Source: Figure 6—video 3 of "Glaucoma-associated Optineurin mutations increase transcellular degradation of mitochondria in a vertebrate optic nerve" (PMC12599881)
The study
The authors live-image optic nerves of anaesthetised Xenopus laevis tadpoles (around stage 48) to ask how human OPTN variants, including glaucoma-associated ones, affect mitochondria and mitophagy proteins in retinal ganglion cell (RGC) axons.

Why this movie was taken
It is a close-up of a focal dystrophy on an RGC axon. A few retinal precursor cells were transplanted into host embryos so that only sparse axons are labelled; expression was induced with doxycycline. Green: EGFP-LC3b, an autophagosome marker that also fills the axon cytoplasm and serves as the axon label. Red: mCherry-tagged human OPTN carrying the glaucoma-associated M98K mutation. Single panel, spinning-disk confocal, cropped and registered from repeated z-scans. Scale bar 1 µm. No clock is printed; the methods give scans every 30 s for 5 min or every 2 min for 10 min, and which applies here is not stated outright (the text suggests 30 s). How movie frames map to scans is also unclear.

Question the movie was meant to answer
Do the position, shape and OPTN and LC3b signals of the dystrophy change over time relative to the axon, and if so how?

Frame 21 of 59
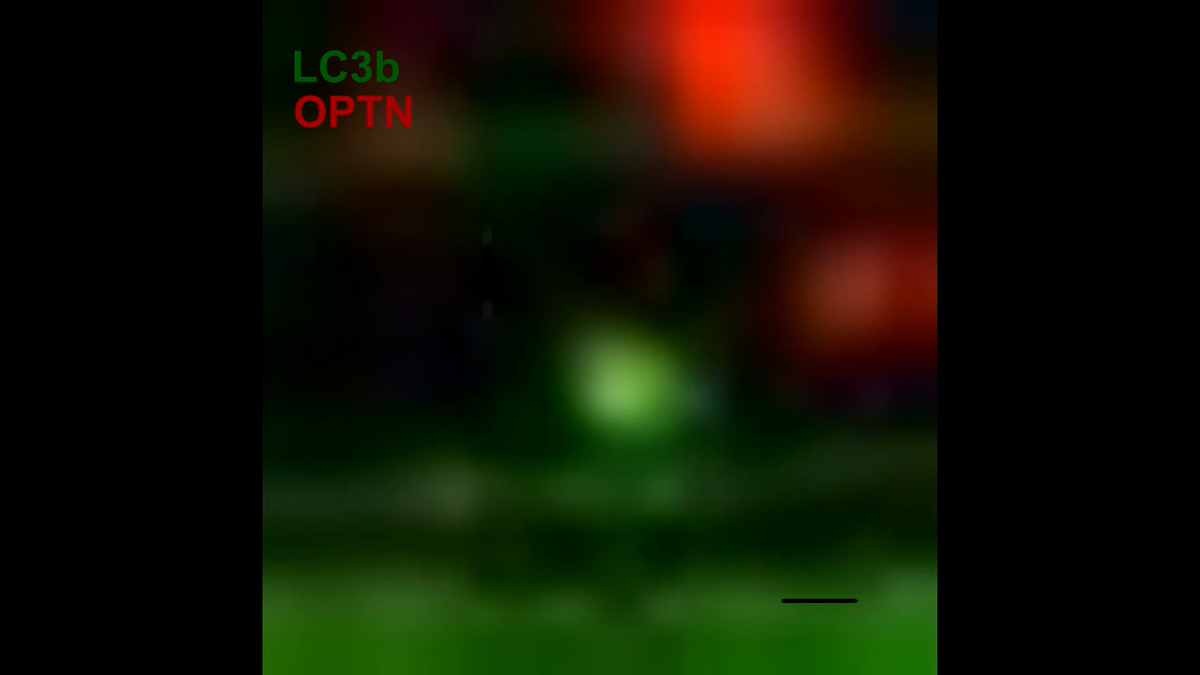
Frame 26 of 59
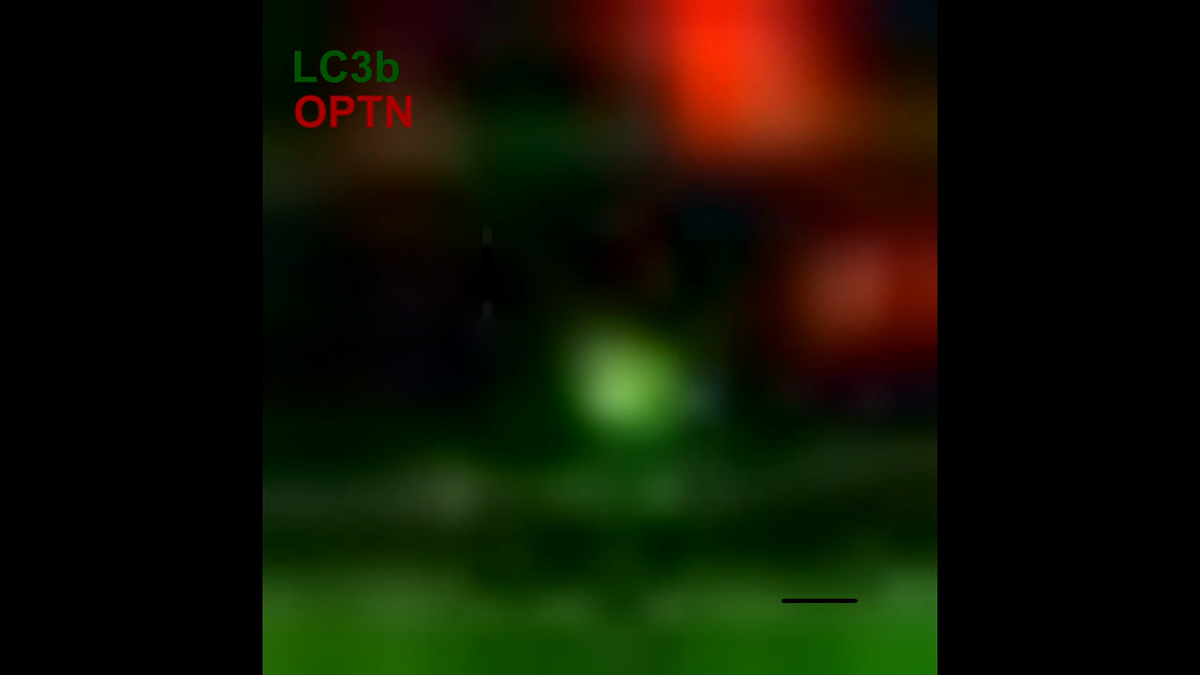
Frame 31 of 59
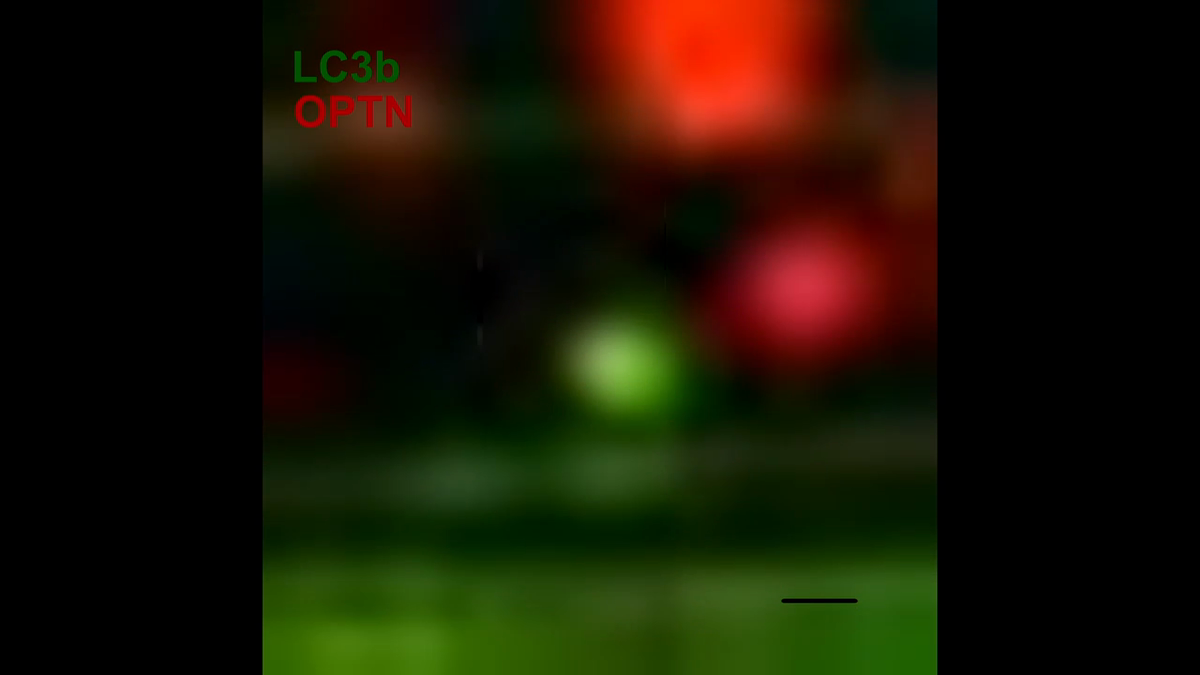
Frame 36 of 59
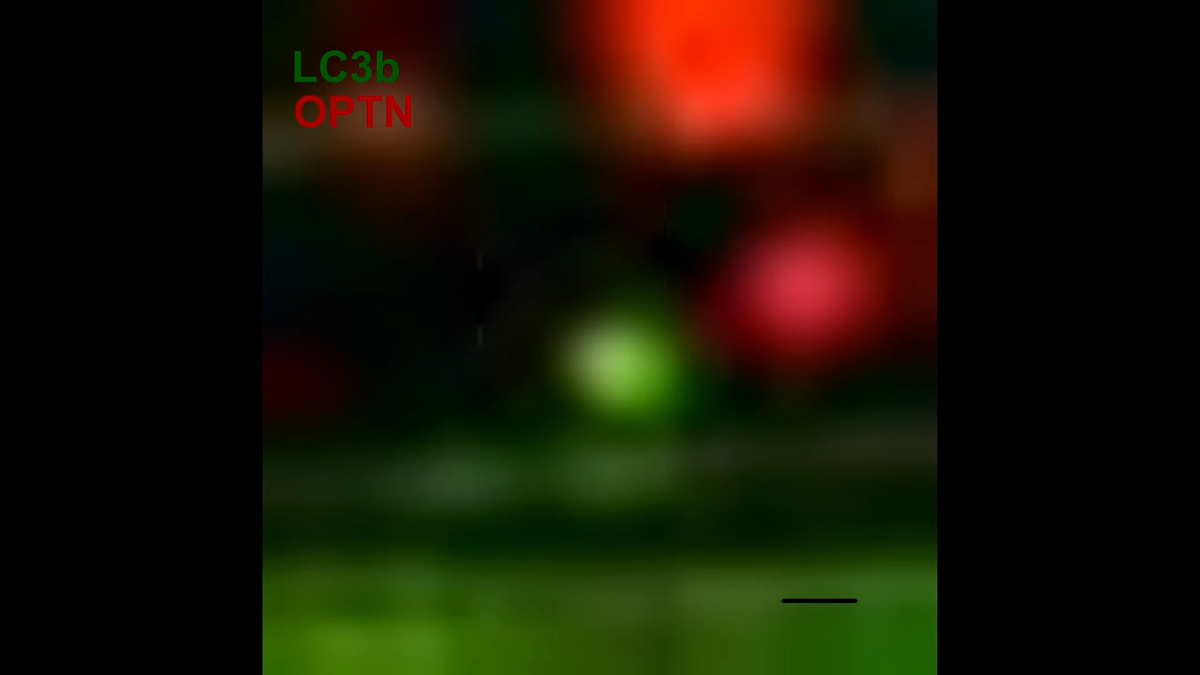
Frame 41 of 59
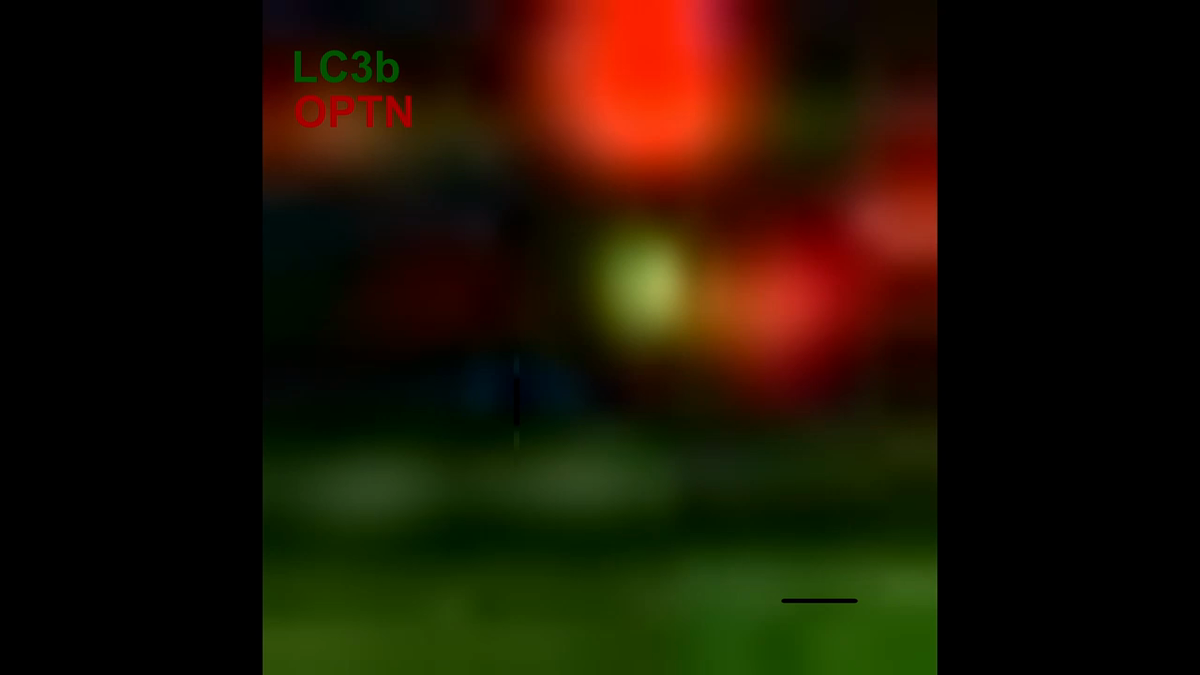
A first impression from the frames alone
The OPTN-rich mass reaches the body's neighbourhood one scan before the body leaves the axon. Seen: the lower OPTN mass brightens and moves about 0.8 µm toward the body at frame 31, while the body is still in its original place. At the next scan (frame 41) the body has moved outward and adjoins that mass, with mixed LC3b and OPTN signal between their cores. At frame 51 the overlap shrinks but they remain neighbours. Inference: this order fits something already carrying shed axonal OPTN, perhaps a phagocytic glial process, arriving first and then drawing the body off. With one event and seven distinct scans, coincidence or a depth change remains quite possible.

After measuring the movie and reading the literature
Shed-protein clump nears axon bulge before detachment
In one movie of one event, a clump of protein outside a frog nerve fibre is nearer a small bulge just before the bulge detaches, but the clump had been drifting closer since the start alongside a second clump, so a targeted grab is not shown.

What cannot be tested comes first. This is one event in one movie with seven scans, without glial label or depth information. Whether anything pulled the bulge off the axon is therefore not testable here, and 0 of 3 other movies opened shows a second detachment.

The order described by the first reader is partly there. At scan 5 (frames 31-40) the lower OPTN mass is 0.81 µm nearer along the axon and brighter, while the LC3b-rich bulge is still about 1.4-1.5 µm from the thin strand. At scan 6 the bulge is 2.64 µm away and overlaps the mass at half maximum; at scan 7 a small gap reopens.

The details weaken the idea of an arrival. A gap of about 1.1 µm remains at scan 5, and the approach began at scan 1. The brightening is not specific: red outside the masses rises just as much, leaving the mass-to-background ratio at 9.2 and then 9.3. Measured against the strand, the mass's largest step is the first one, not the one before detachment, although strand position along the axon is only roughly known. In raw coordinates, chance would put the largest step there one time in six.

A second, upper OPTN mass moves too. Both go about 2 µm left, in the same direction in 5 of 6 intervals, staying 3.2-3.7 µm apart. This suggests a loose group shift of OPTN-bearing tissue, which I infer to be glial. The support is moderate: step sizes correlate at 0.61 with permutation p = 0.10, and the lower mass outran the upper by about 0.54 µm at the critical step. That excess is what remains for a directed reach. A depth or display change is a serious rival, given the broad red rise. The crop edges also bias early positions.

The authors already report the detachment within 30 s, apparent amalgamation with outside OPTN, and a later OPTN rise in the bulge. Red in the bulge rises here too, from 116 to 143, but blur from the adjoining mass could contribute. Their Fig. 5 places axonal material inside astrocytes, though not for this event. The only thing I did not find in the paper is the position of the mass beforehand. That a phagocyte can promote extrusion is known genetically for worm exophers; microglial uptake from Xenopus retinal axons is known in the tectum.

A decisive test would be host astrocyte membrane label with full 3D stacks over many events, comparing contact times with shuffled tracks.

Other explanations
1. A phagocyte process carrying OPTN reaches in and draws the body off (about 12%). FOR: scan order; the lower mass's 0.54 µm excess at step 4; the body ends beside the mass. AGAINST: a 1.1 µm gap one scan before departure; brightening not specific; largest strand-relative step is step 1; raw order expected by chance 1 in 6; no glial label; one event.
2. Depth, display or projection change creates much of the apparent approach (about 25%). FOR: red rises about 1.6-fold both in the mass and outside it; upper red area grows from 3.1 to 5.0 µm² over scans 4-6. AGAINST: body red rose only 1.13-fold; the body's outward step of 1.08 µm exceeds the strand's 0.08 µm cross-axis shift, so the detachment itself is harder to explain this way.
3. The body pinches off alone beside a mass that happened to be there (about 13%; overlaps with the best account). FOR: body motion alone would close the gap from 2.64 to 2.04 µm, mass motion alone to 2.30; strand-relative, the body moves about 1.0 µm along the axon toward the side of the mass, while the mass moves 0.35 µm away. AGAINST: does not explain the earlier approach, and the body moves back 0.83 µm strand-relative at scan 7.

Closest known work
Nearest: PMC12599881 (source, opened): same event, detachment and amalgamation reported. Left as new: only the position of the OPTN mass before detachment.
PMC10023159 (opened, passages): in C. elegans, exopher production needs CED-1, ARF-6 and SEC-10 action in the neighbouring phagocyte. Same idea of a phagocyte promoting extrusion; differs in organism, cell and genetic rather than timing evidence.
PMC7963485 (opened, passages): microglia contact Xenopus RGC axons in the tectum for minutes to hours and gain axonal fluorescence. Same animal and axon type; different glia and place.
Davis et al. 2014, cited by the source as mouse precedent, not read: the id I tried was not in the collection.

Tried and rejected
- Correction to my first draft: the OPTN field moves left in 4 of 6 intervals, not 5. The red touching the right edge in scans 6-7 may be a third red patch near the edge (peak listed), not the lower mass.
- Thresholded mass centroids were dropped for peaks because the edge and the body contaminate them in late scans.
- The main-axon edge was dropped as reference because it jumps from 563 to 622 px; strand used.
- Cross-correlation passed a known-shift self-test, but the strand's along-axon shift is broad, so strand-relative steps are approximate.
- Loading movie: only a weak red rim near the body was found, no separate OPTN mass to track.
- Failed code in checks was redone in a check.

